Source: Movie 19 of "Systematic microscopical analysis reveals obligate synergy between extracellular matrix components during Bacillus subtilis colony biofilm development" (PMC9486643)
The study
The authors use time-lapse confocal microscopy to follow B. subtilis NCIB 3610 colony biofilms growing on MSgg agar at 30 °C, and compare the wild type with strains lacking extracellular matrix genes.

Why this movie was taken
It is one of a set, one strain per movie, viewing the biofilm-agar interface from below, near the colony edge. The strain here is the tapA deletion; TapA is a secreted protein that may anchor TasA fibres to the cell and can template their formation. The colony was started from about 20% cells making GFP constitutively and 80% without it, both tapA mutants, so bright areas are GFP-positive cells and dark areas are not necessarily empty. Single grey-scale panel, 10x objective. The printed clock, approximate colony age, runs from 12 h 0 min to 26 h 42 min, apparently in 18 min steps. Scale bar 100 µm.

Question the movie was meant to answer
Does the biomass at the agar surface move or change as the colony grows, and if so how, where and in which direction?

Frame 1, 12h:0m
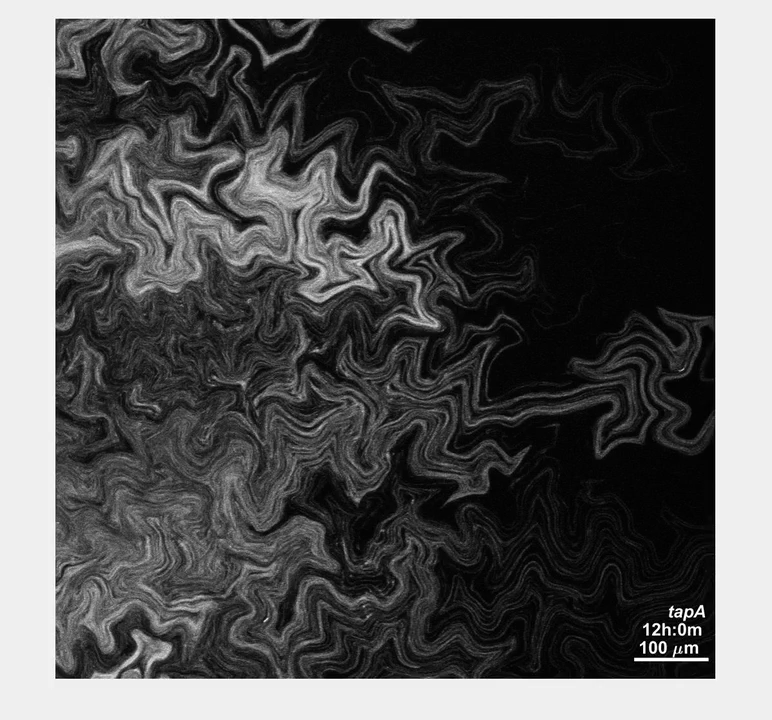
A *Bacillus subtilis* colony biofilm grows by cells elongating and dividing end to end, and in matrix-producing conditions the daughters often stay joined as chains. In the wild type, a secreted matrix of exopolysaccharide and TasA fibres binds the cells together, with a BslA coat at the surface. This strain lacks TapA, so TasA fibre assembly or attachment is probably impaired. Nutrients come from the agar, and growth pressing against neighbours, agar friction and matrix should generate stresses that bend or displace the biomass. The movie asks whether this bottom layer stays put or moves.

At 12 h the tapA mutant has already built a dense, ordered basal layer. Its cells lie in parallel bundles, some traceable for hundreds of micrometres, folded into tight zigzags and hairpins. Such folding is what buckling would produce when chains lengthen faster than they can spread, so TapA is evidently not required for chaining or alignment. Strongly labelled domains beside sparse ones suggest that GFP-positive descendants stay near their relatives. Thin labelled threads cross the dark areas, which are therefore probably occupied largely by GFP-negative siblings, although bare agar cannot be excluded. One frame cannot show whether the folds are still moving.

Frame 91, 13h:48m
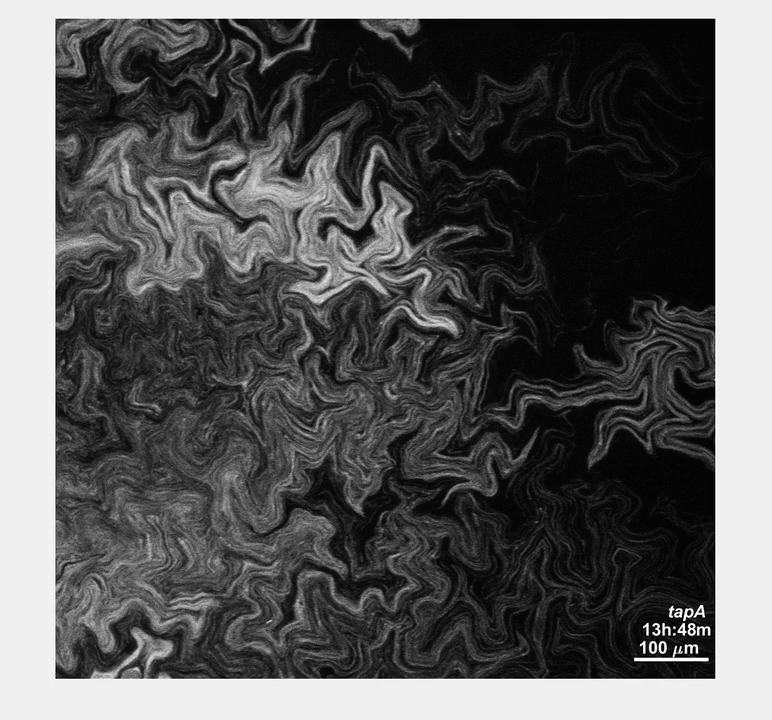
Growth in the outer part of the tapA colony is still pushing the basal layer outward and buckling it, while the inner part has nearly stopped moving. Deep in the colony, individual hairpins stay within about 3 µm of where they were 1.8 h earlier. Movement rises steeply toward the sparsely labelled side, presumably the colony edge: the tip of the strongest GFP-positive fold advances by roughly 25 µm, and faint bundles farther out by roughly 30-50 µm. Most of that outermost advance comes in the first hour and then slows, so the layer is being caught while it brakes.

The braking is accompanied by buckling. A nearly straight bundle crossing a dark area has become kinked, and some of the broad waves near the edge have crumpled into tight zigzags, as expected if chains lengthen faster than they can spread; in other B. subtilis chains, friction along the growing chain localises such buckling [PMC6533293]. The threads crossing the dark areas move and fold with their neighbours, which fits unlabelled siblings filling much of that space. The quiet interior probably reflects slower growth as nutrients run down, stronger friction with the agar, or jamming by neighbours; GFP cannot separate these. Either way, the inner layer can hold its place without TapA.

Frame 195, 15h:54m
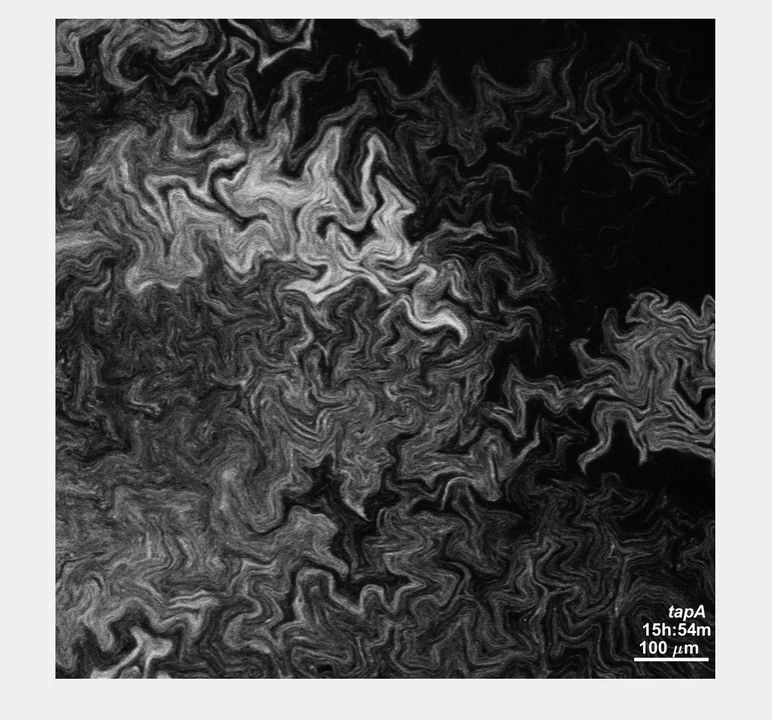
The outer basal layer keeps buckling, now mostly by crumpling in place. The GFP-positive bundle bridging a dark area, kinked mainly at its inner end at 13 h 48 min, gains short kinks along its length while its two ends stay roughly the same distance apart, as expected if its chains lengthen between neighbours that do not yield.

Outward movement has slowed sharply, to around 1 µm per 18 min in the outermost part, and is no longer uniform. The strongest GFP-positive fold advances only about 10 µm and its tip curls sideways instead. Faint loops farther out fold into zigzags, with some bends still moving outward by about 20 µm, while a fold tip on the outer domain shifts slightly the other way. This looks like local rearrangement under compression more than bulk sliding.

Within that outer domain, folds pack together and dark lanes narrow. Unlabelled siblings may be squeezed aside or upward, or labelled cells may be spreading over them; one optical plane cannot tell. The interior hairpins remain fixed, so the basal layer still holds its pattern there without TapA.

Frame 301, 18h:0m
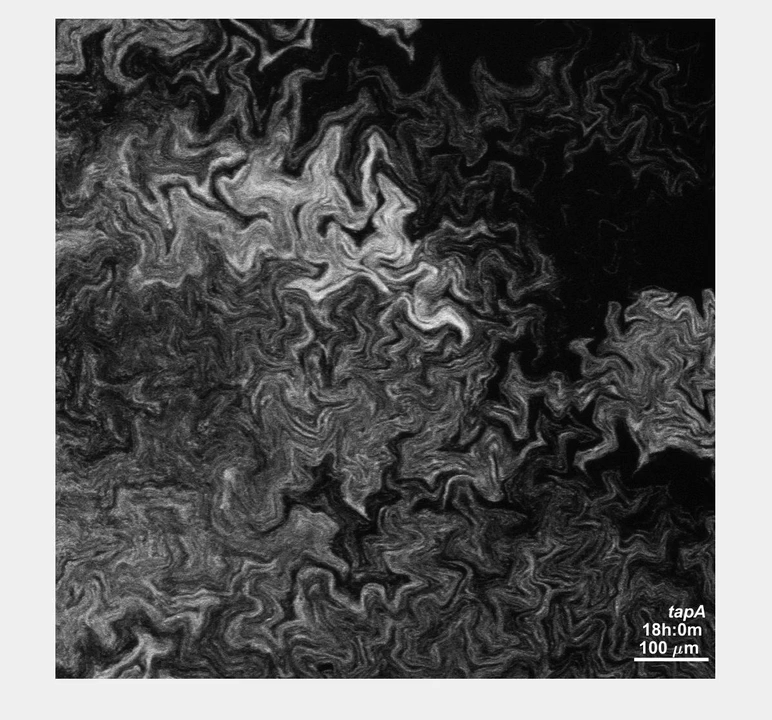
The outer basal layer is still lengthening, but it now takes up nearly all of that growth by folding more tightly in place. The strongest GFP-positive fold, which had been creeping outward, barely advances over 2.1 h, so net outward transport has almost stopped here. The labelled bridge keeps its two ends roughly fixed while its kinks close into tight loops, mostly by about 17 h. In the neighbouring outer domain, fine secondary folds fill the interior and dark lanes narrow, although much of its boundary holds. A lone labelled thread in the dark area also coils, probably carried by unlabelled siblings crumpling around it.

The quiet zone therefore seems to be spreading outward, probably through jamming, agar friction or falling growth. The inner layer keeps its folds but looks dimmer and grainier in places, which may reflect less GFP per cell, local cell loss, bleaching or a slight focus shift. TapA is not needed for this late in-place buckling; whether it alters the extent requires the wild type.

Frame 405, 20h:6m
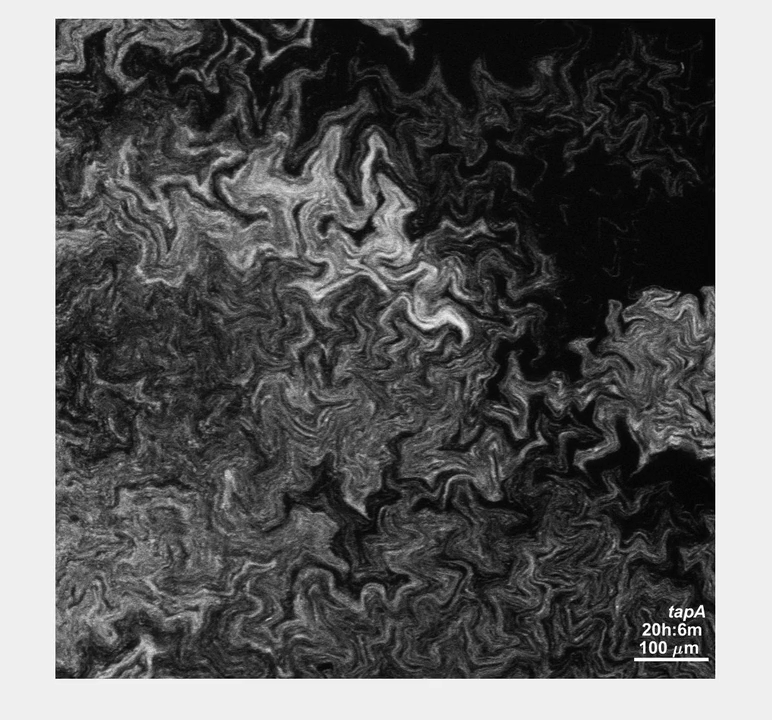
The basal layer of the tapA colony has now almost locked in place, and the quiet zone has reached the outer folds. Over 2.1 h the strongest GFP-positive fold, the looped bridge and most of the outer domain's outline keep their shape, and nearly all labelled material moves by less than 2 µm, with only slight tightening of fine outer folds. Chains here are therefore lengthening little, or any continuing growth is going upward, out of this plane; the view from below cannot separate these.

What still changes is the state of the inner layer. Its hairpins stay put, but smooth labelled bundles gradually turn grainy, most clearly in the older part away from the edge. The overall GFP signal there does not fall, so bleaching or a general loss of labelled cells is unlikely, though a slightly tilted focus could contribute. Cells within a fixed pattern may be diverging, some brighter and some dimmer, as nutrients run down. Sporulation is possible, but no spores can be resolved here. In the oldest part a small dark spot about 8 µm across has also opened within a labelled area that was continuous at 18 h, the first sign of a gap.

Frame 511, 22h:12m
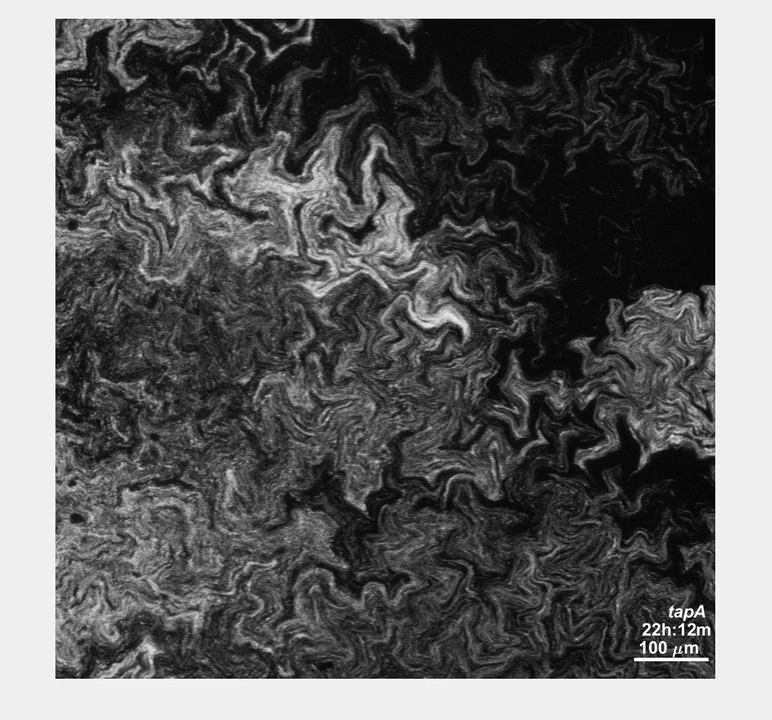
The tapA basal layer is now locked almost everywhere: the strongest GFP-positive fold, the looped bridge, the outer domain and even the thin threads in the dark region keep their shape and position over 2.1 h. Only the oldest part still creeps, by about 2 µm toward the edge relative to the outer folds. That supports the earlier view that the quiet zone has reached the outer folds, with little chain lengthening left in this plane.

The main change is local and lies in that oldest part. The small dark spot seen at 20 h widens gradually into a distinct roundish gap about 15 µm across, and a few other gaps appear or deepen in the labelled layer. The folds around them keep their course, so chains were probably not simply pushed aside by growth. GFP-positive cells may be lysing or losing fluorescence there, or a small patch may be lifting off the agar out of focus. Localised cell death occurs in other B. subtilis colony biofilms [PMC13343845], but no death marker was used here. Surrounding bundles remain grainy, consistent with continued ageing of a static layer.

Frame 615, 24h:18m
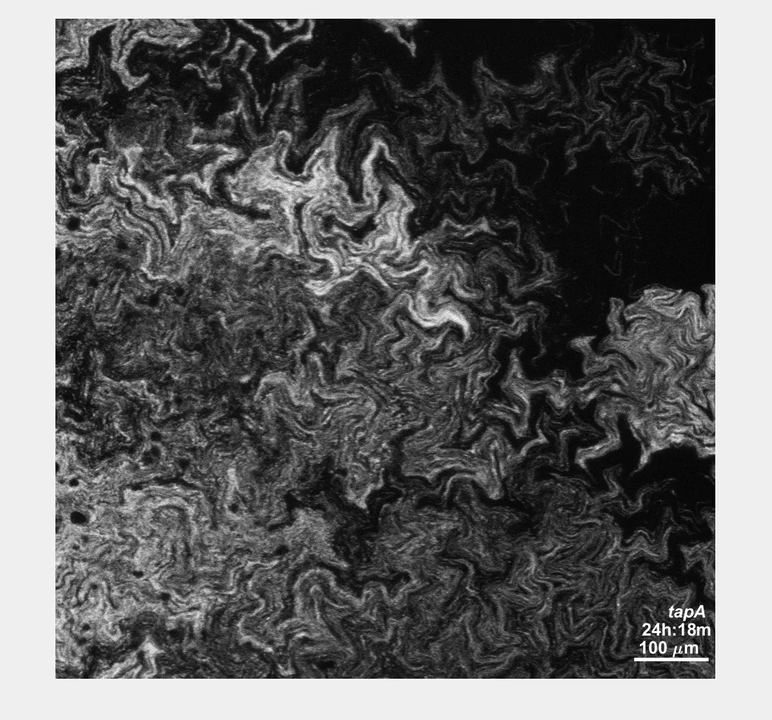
The tapA basal layer is now losing continuity in its oldest part, while its folded pattern stays locked. Over 2.1 h the round gaps multiply from a few to well over a dozen scattered holes, mostly 10-15 µm across. The most prominent one enlarges modestly, from about 15 to 19 µm. They darken gradually and at fixed sites, and the hairpins around them keep their course, which again argues against chains being pushed apart by growth.

The gaps are rounded and interrupt bundles instead of following the lanes between folds, so they are unlikely to be just unlabelled siblings. Small pockets of fluid or gas lifting cells off the agar would fit that shape; B. subtilis colonies can draw fluid from the agar [PMC9759580]. Clustered lysis would also fit, and one could lead to the other. GFP in one plane cannot separate these. The younger outer folds remain crisp and almost free of comparable holes, apart from one faint dark spot beside the strongest fold, so the change probably tracks age or local nutrient depletion. Similar gaps open in the companion tasA and sipW deletion movies, so they are not peculiar to losing TapA, although those strains also lack normal TasA fibres and the wild type is still needed.

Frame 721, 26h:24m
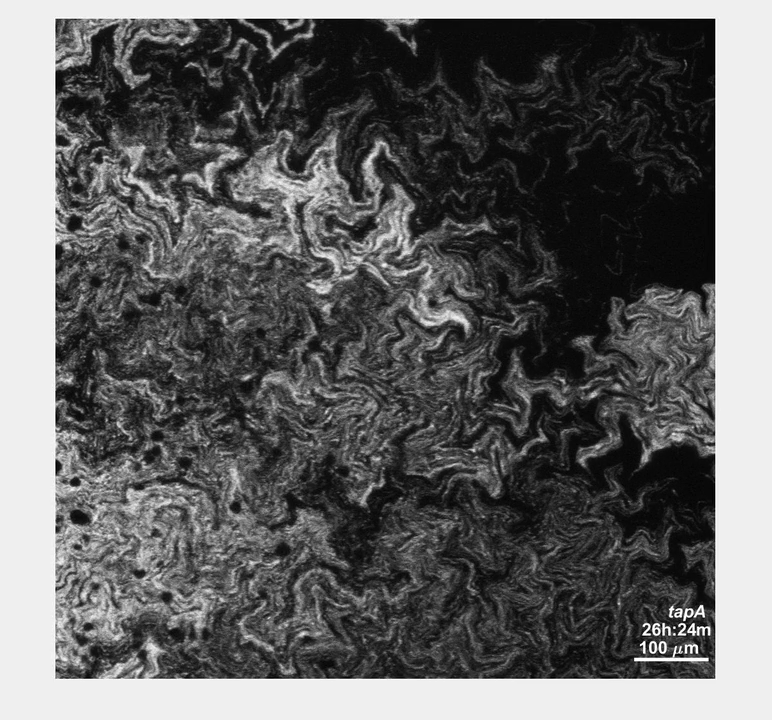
The tapA basal layer keeps its folded pattern but continues to open up, with the zone of gaps spreading toward the younger biomass. Over 2.1 h existing gaps darken and gain sharper rims, and new ones appear, mostly in the oldest part but also among the mid-colony folds; one about 10 µm across becomes distinct against the strongest GFP-positive fold itself. The largest gap keeps widening slowly, from about 19 to 23 µm, and most others remain near 10-15 µm. So the labelled layer is now losing continuity both through more sites opening and through slow enlargement of old ones.

Neighbouring bundles are not visibly pushed aside, so local lysis or small fluid or gas pockets lifting cells out of the plane still fit better than spreading growth. The outward progression favours a process tied to age or nutrient depletion, while the outer domain stays largely intact. The oldest part again creeps about 2 µm toward the edge relative to the outer folds, so it is not perfectly fixed.

For the movie's question, the sequence is early outward movement that rapidly slows, growth-driven buckling in place, locking from the interior outward, then local loss of labelled signal from a nearly static layer. TapA's contribution needs the wild type.

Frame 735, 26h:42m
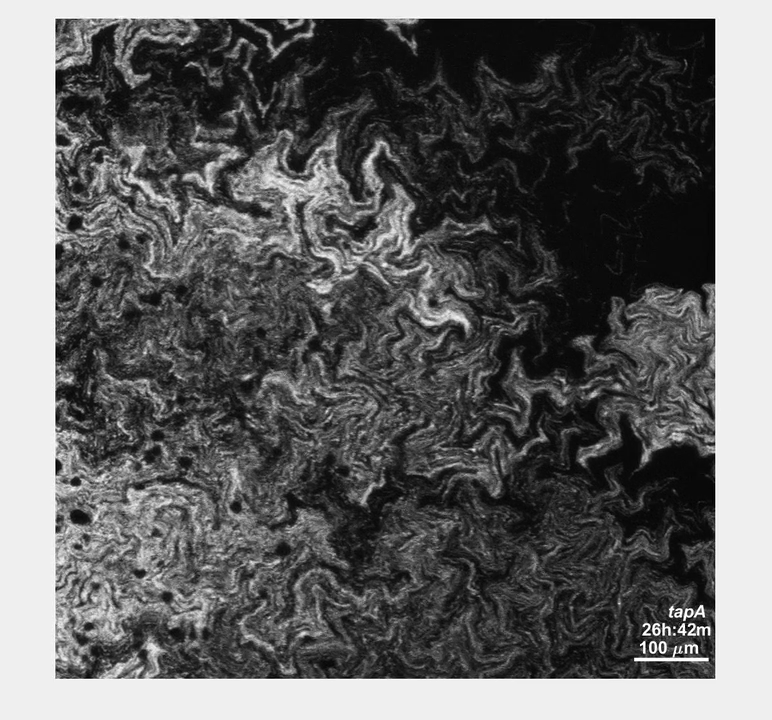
The tapA basal layer did not visibly change in this last 18 min: folds, the labelled bridge, outer domain and gaps all keep their shape and place, and no new gap clearly opens. Different parts of the layer shift relative to each other by less than about 0.5 µm, whereas the strongest fold moved about 2-4 µm per 18 min while it was still advancing. One interval cannot prove that growth has stopped, but it fits the locked state seen over the preceding hours.

The stability of the gaps is also informative. They persist at the same sites without closing, so neighbouring chains are not growing or sliding in to refill them, as expected of a jammed or nutrient-limited layer. Their lack of sudden expansion fits slow local lysis or stable pockets beneath lifted cells, but does not decide between them. Cells above this plane could still be growing unseen.

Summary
In the *tapA* mutant, growing and dividing cells form long aligned bundles at the agar. Lengthening bundles that cannot spread freely probably buckle, giving zigzags and hairpins already present at 12 h. From 12 h to 13 h 48 min biomass nearer the presumed colony edge moves outward, by roughly 30-50 µm in the outermost faint bundles, and slows quickly; inner hairpins stay within a few micrometres. From then to about 16 h the outer layer mostly crumples in place: folds sharpen and pack, and a nearly straight bundle becomes kinked. The strongest GFP-positive fold advances 35-40 µm in all. By 18 h outward creep has almost stopped, and by about 20 h the pattern is nearly locked from the interior to the outer folds, probably through nutrient depletion, friction or jamming. Older biomass turns grainy. A first round gap opens at about 20 h, and gaps multiply, widen slowly and appear farther outward by 26 h 42 min, without obvious displacement of neighbouring folds. TapA is therefore not required for alignment, buckling or locking.

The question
The movie answers clearly for this field, but only partly for the whole biofilm. The basal biomass moves early, outward and fastest near the edge, then stops. Comparing 12 h with 13 h 48 min shows the outward movement; 13 h 48 min to 18 h shows mostly local crumpling in several directions. From 18 h the fold pattern is nearly fixed, except that the oldest part creeps about 8 µm toward the edge relative to the outer folds by the end. No concerted return toward the interior is seen, unlike the reversal the study describes for the wild type and the *bslA* mutant. Upward growth, unlabelled cells and the true edge cannot be followed, and TapA's effect requires a matched wild type.

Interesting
1. Round gaps, mostly 10-15 µm across and up to about 23 µm, open in the older layer without visibly displacing folds. Similar gaps open in the companion *tasA* and *sipW* deletion movies, so they are not peculiar to *tapA*. They could be clustered lysis or fluid or gas pockets. Their appearance is certain, their cause is not. Z-stacks with a membrane-impermeant death dye and a second label in the GFP-negative cells would separate these.

2. The oldest biomass becomes grainy, and its mean signal rises by about a quarter between 20 h and the end while the outermost folds gain less than a tenth. General GFP loss is thus too simple, and one uniform display change would not explain it. Cells may be diverging in survival, GFP content or distance from the focal plane. I am fairly sure of the change, not of its cause. Calibrated imaging with a second constitutive reporter and a sporulation reporter would test it.

3. Movement stops in the interior before the outer folds, which suggests a locking front. I am fairly sure of the order, less of the cause. Velocity mapping at different nutrient levels and agar stiffnesses, alongside a growth reporter, could separate starvation from mechanical jamming.

